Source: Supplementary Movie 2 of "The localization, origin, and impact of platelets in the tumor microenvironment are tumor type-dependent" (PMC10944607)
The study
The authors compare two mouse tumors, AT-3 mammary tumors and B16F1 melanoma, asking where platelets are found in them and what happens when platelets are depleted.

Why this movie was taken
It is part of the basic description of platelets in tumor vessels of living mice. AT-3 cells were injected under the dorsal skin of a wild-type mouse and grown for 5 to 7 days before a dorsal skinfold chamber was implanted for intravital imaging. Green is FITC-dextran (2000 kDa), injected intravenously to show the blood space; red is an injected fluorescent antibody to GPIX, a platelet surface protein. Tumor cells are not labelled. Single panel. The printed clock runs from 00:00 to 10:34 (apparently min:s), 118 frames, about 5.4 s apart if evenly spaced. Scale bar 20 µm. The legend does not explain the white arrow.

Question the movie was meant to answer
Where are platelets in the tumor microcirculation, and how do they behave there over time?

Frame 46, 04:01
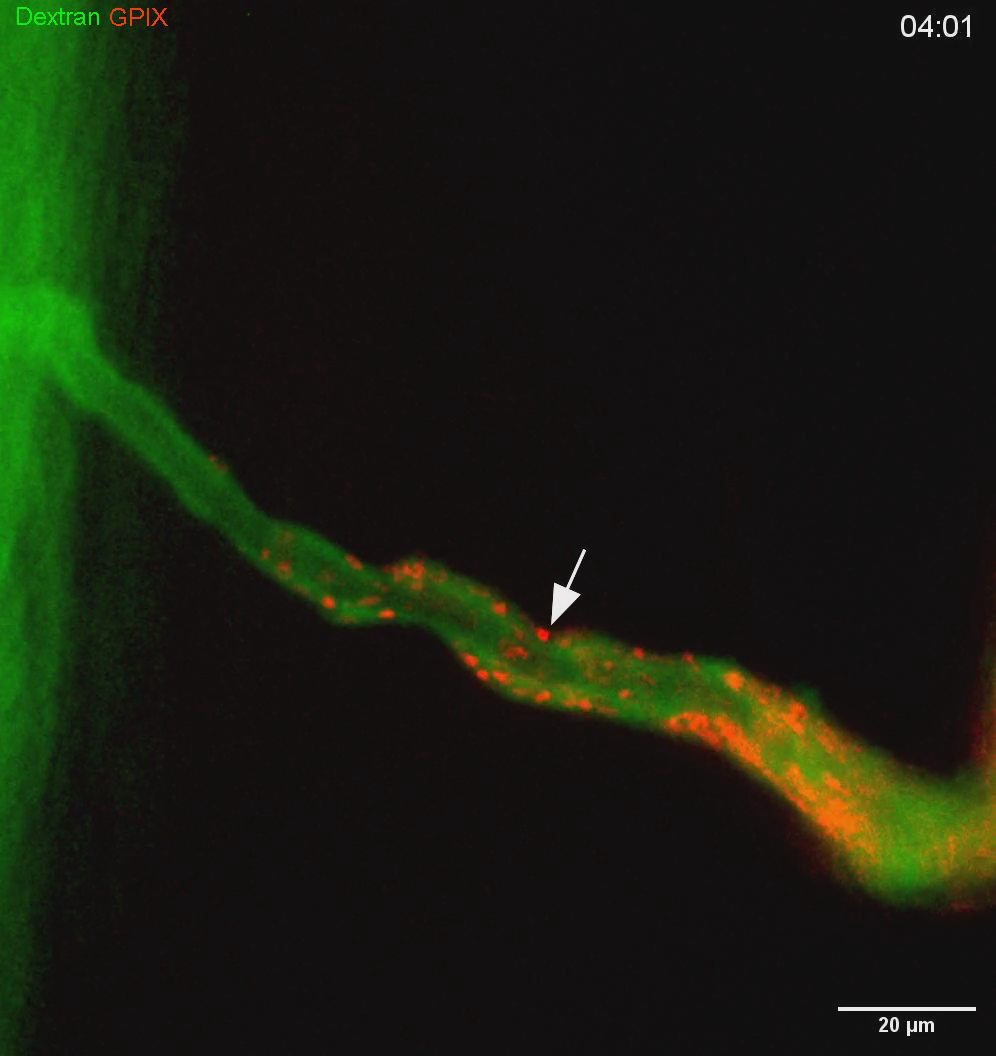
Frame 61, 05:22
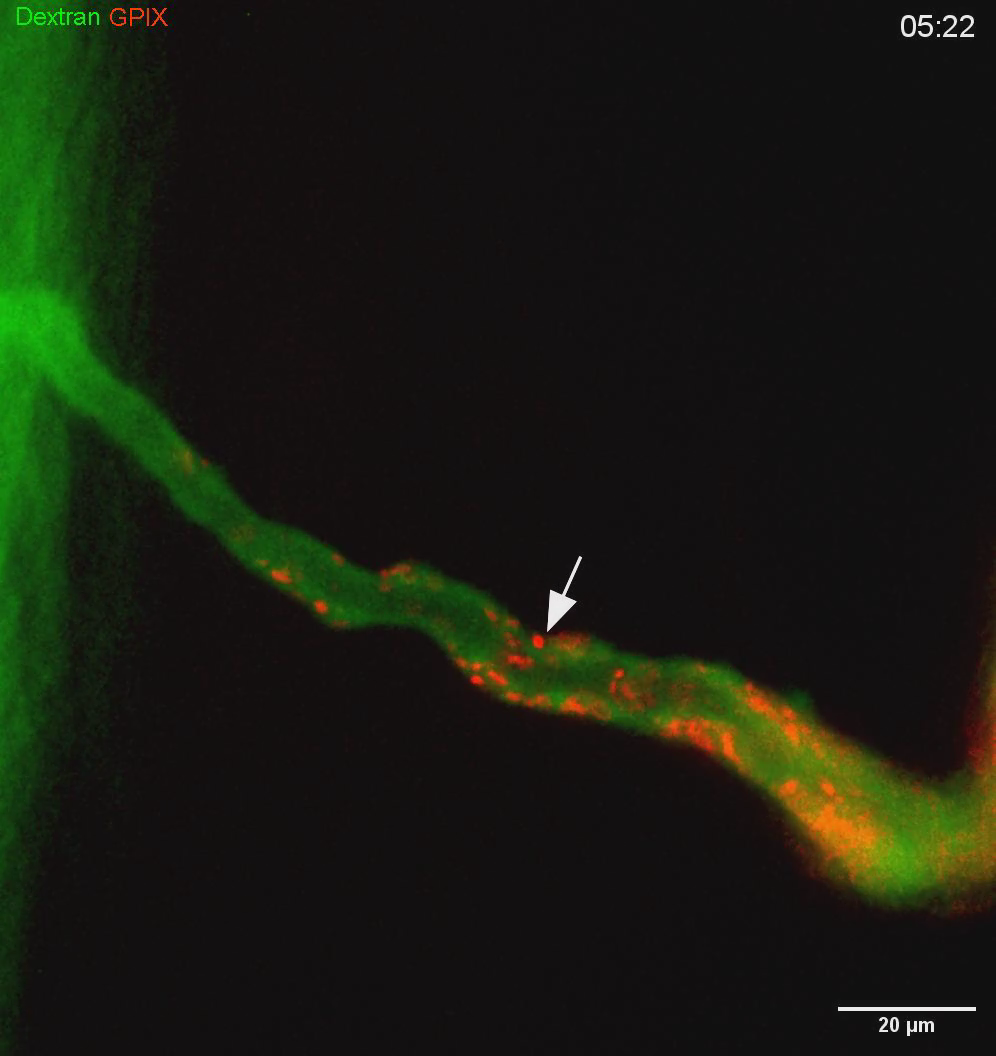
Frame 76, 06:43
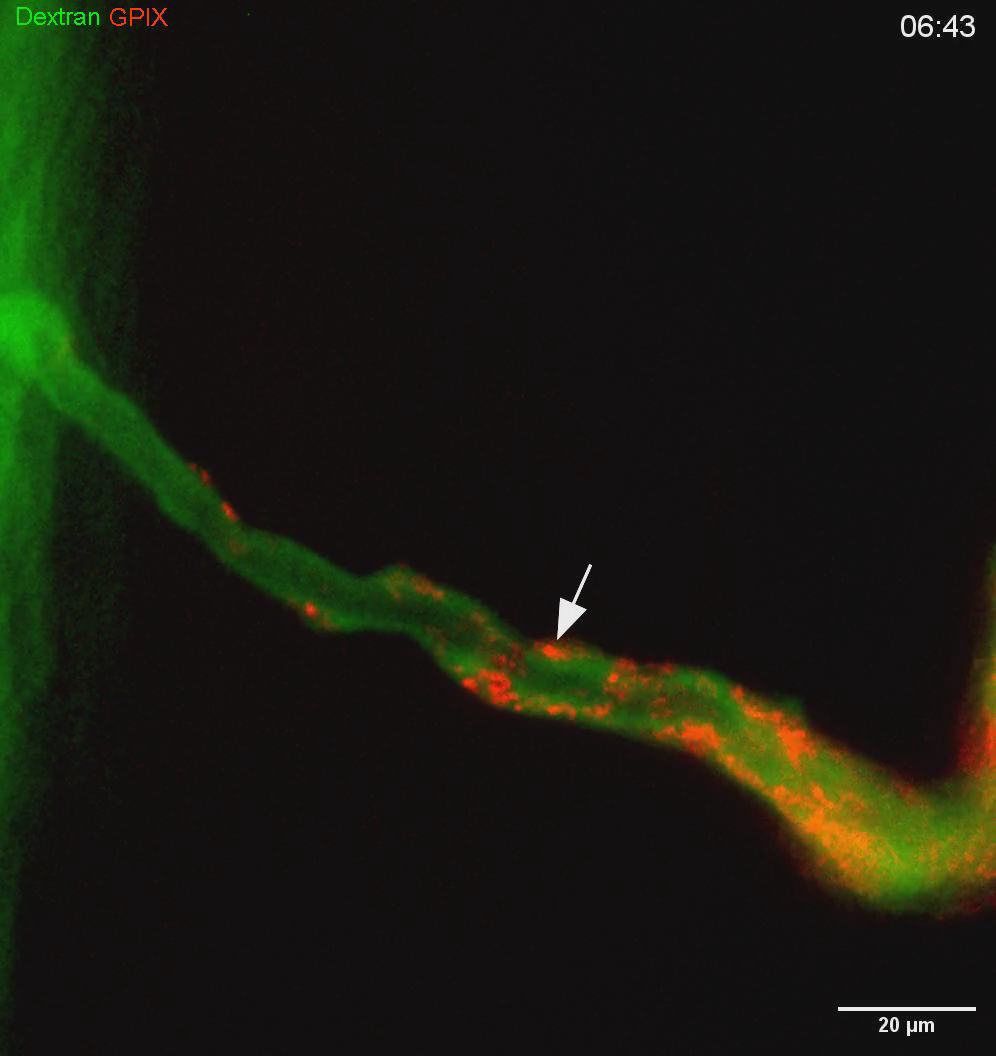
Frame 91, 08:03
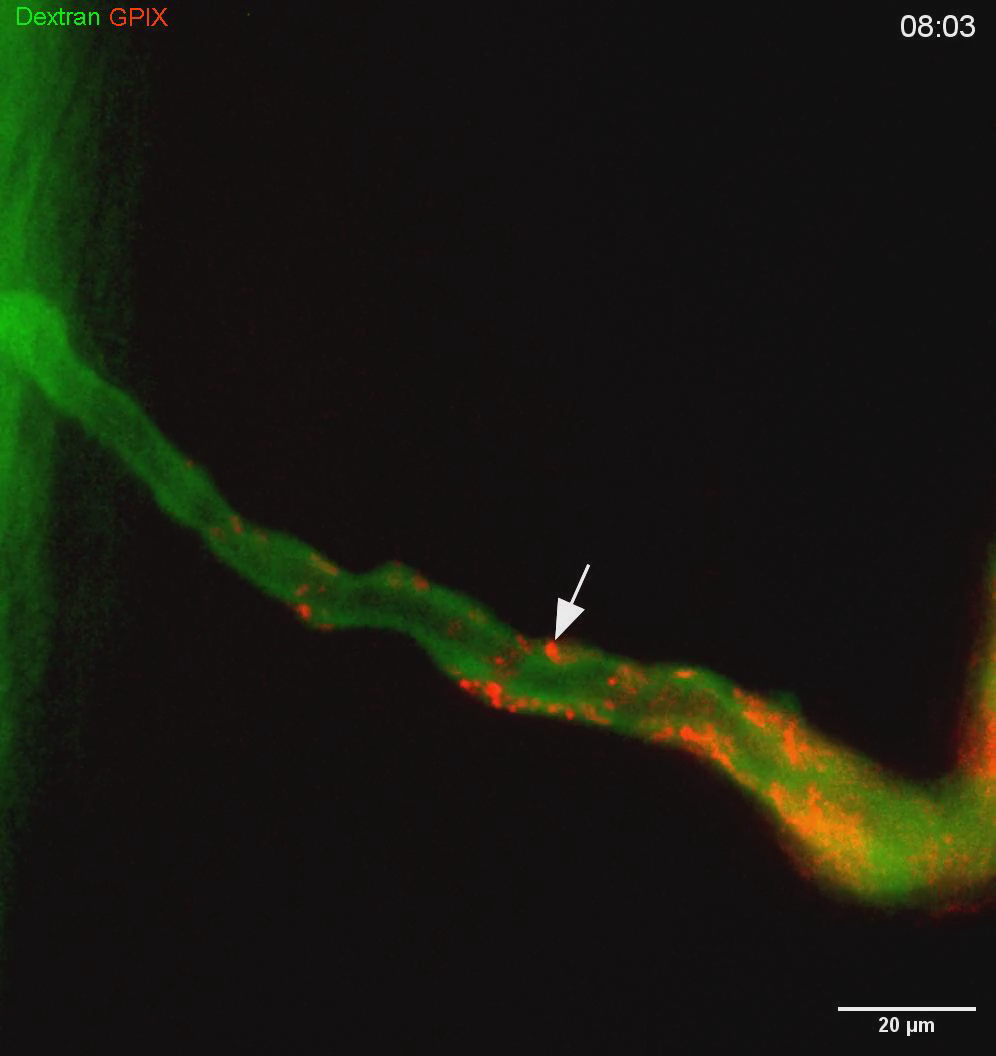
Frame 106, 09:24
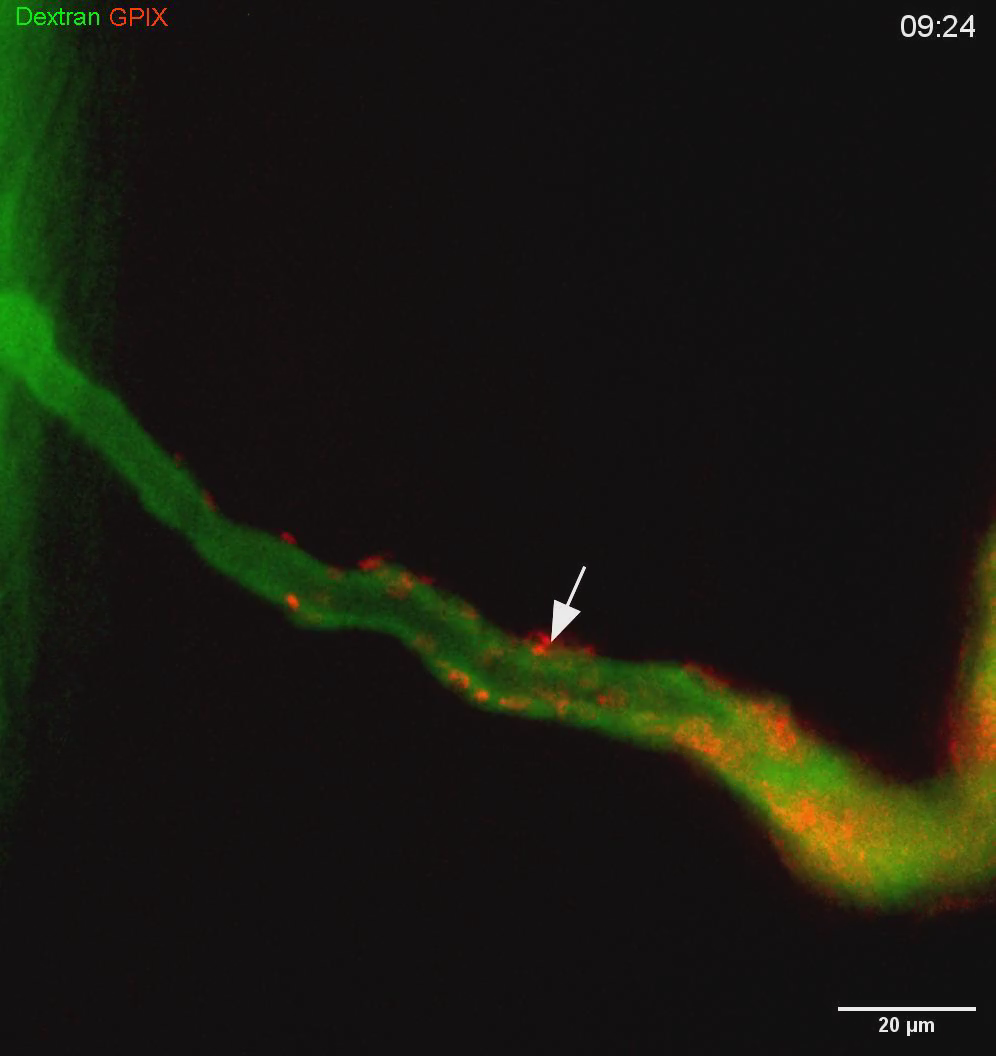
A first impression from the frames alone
A loose, sometimes ring-like platelet group holds a site for over four minutes, then travels as a unit. Seen: several GPIX spots gather beyond the arrow by about 04:18-04:28, sometimes around a GPIX-poor centre (frames 54, 101). They repeatedly loosen and regroup at one site. Between 08:46 and 09:19 the group moves about 5 µm toward the wide segment while platelets on the adjacent wall stay put, and it is gone by 09:29. Established: freely flowing platelets would leave far faster, and platelets can ride on intravascular leukocytes. Inference: the hollow centre may be an unlabelled arrested, then crawling, leukocyte decorated with platelets. A rolling loose aggregate, or focus drift across several wall platelets, could also explain it.

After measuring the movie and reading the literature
A platelet cluster shifts around one held platelet
In one small vessel of a mouse breast tumor, a platelet held its place for about five minutes inside a constantly changing group, which then left the site; this looks more like a small, loose platelet clump than platelets riding on a white blood cell, but neither was tested directly.

The decisive tests could not be run: there is no leukocyte marker, no z-stack, no adhesion block, and sampling is too slow to follow single platelets. What follows is one event in one movie.

Platelets in this AT-3 tumor vessel mostly sit on the wall. The reader noticed a looser group in mid-lumen that holds a site, sometimes looks like a ring, and then travels as a unit. After drift correction the group is real as a pattern, but it is not one stable object.

What holds the site is one GPIX spot, detected in 61 of 61 frames from 43 to 103. Around it, and toward the wide segment, the pattern changes between frames. Spot number in this stretch rises two- to threefold while the upstream lumen changes little. Successive-frame correlation is 0.49, against 0.88 on the walls; other lumen is similarly low (0.39-0.60). Platelets may be exchanged, or the same ones may rearrange.

The start is uncertain, because focus steps at frames 45-47 and wall platelets change too. The end is only partly secure. The spot moves 1 µm in frames 101-103, and a clump is seen shifting toward the wide segment in frames 103-105. The full 5 µm path depends on an ambiguous link. By frame 107 the lumen pattern is different (-0.09) while the walls match (0.81, 0.79). Against departure of many platelets, spot number in the wider stretch does not fall.

The ring does not support a leukocyte. Wall platelets score as rings just as often. The ring in frame 54 has a rim only about 1.2 µm from its centre, the hole moves, and dextran in the hole equals the rim. A shallow dextran dip accompanies the group, but a similar one occurs earlier without it, and it does not clearly move with the clump. A platelet-carrying leukocyte is possible, at about 12%.

I favour a small, loose platelet microaggregate at one held platelet (about 60%). Adhesion, aggregation, depth and flow direction are inferred; the instrument was a fluorescence macroscope with a camera.

The paper reports minutes-long adhesion of mainly individual platelets and scarce occlusive microthrombi in AT-3 (Fig. 3). It does not describe this group in the passages read. Platelet aggregates in tumor vessels, reversible thrombus shells and platelet-neutrophil complexes are known. The sequence was seen in 0 of 5 other movies, none of them a full test. It is one modest case of a known kind.

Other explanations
1) Arrested then moving unlabelled leukocyte carrying platelets: about 12%. FOR: green relative to upstream is 0.83-0.88 in frames 47-105 and about 1.0 before and after, and is low in platelet-poor frames too (0.87 vs 0.84). AGAINST: the dip is shallow and diffuse, a similar 0.89-0.90 dip exists at s28-31 in frames 1-15 without the group, it does not clearly move with the clump, its start coincides with the focus step, and ring centres contain dextran.
2) Unrelated platelets on near and far walls entering and leaving focus: about 18%. FOR: focus step at onset, defocused frame 106, widefield microscope, ambiguous anchor link, unchanged spot number afterwards. AGAINST: both walls remain correlated across the departure (0.81, 0.79) while the lumen does not; clump seen shifting in a check.
3) Passing platelets slowed at a flow or geometric irregularity without sticking to one another: about 10%. FOR: changing pattern, weak earlier red at the site. AGAINST: the fixed spot and the clump in frames 103-105.

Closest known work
Nearest opened: PMC4466636 (passages): P-selectin-dependent platelet aggregates in mouse tumors, including inside blood vessels; same setting of platelet groups in tumor vessels, but fixed tissue and another tumor. Left as new: only minutes-scale live behaviour of one such group in an AT-3 vessel.
PMC10944607 (source; passages and Fig. 3 opened): same experiment, individual adherent platelets reported; the group's behaviour is not.
PMC13004377 (opened, passages): model of arterial thrombus with a stable core and a reversible shell whose platelets detach; similar logic, but injured arteries and simulation.
PMC5116072 (opened, passages): platelets bound to intravascular neutrophils through P-selectin/PSGL-1, imaged in lung; neutrophils are labelled there, no leukocyte is labelled here.
PMC3580536 (not opened, abstract only): platelet rolling and arteriolar thrombosis in dorsal skinfold chambers.
The search covers titles and abstracts of open papers, so absence of an exact match is weak evidence.

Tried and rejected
Ring detector: fires as often on wall platelets (48 of 60) as on the group (46 of 60), and its frame 54 maximum missed the visible ring, so it neither proves nor excludes rings; a second, hand-selected measurement was added. Dextran dip: present, but not specific and not clearly moving; a darker long-lasting dip also exists near s≈7. Bright-area centroid: includes neighbouring wall platelets; it moves 27.5 to 29.8 µm in frames 103-105 but fluctuates by as much earlier, so it does not prove travel. An earlier draft called the 103-104 link a nearest match and the travel confirmed; a check shows it is ambiguous, so this was narrowed. Red saturation is negligible and no duplicated frames were found. Blob counts in the non-tumor movie mainly captured diffuse vessel signal and were not used.

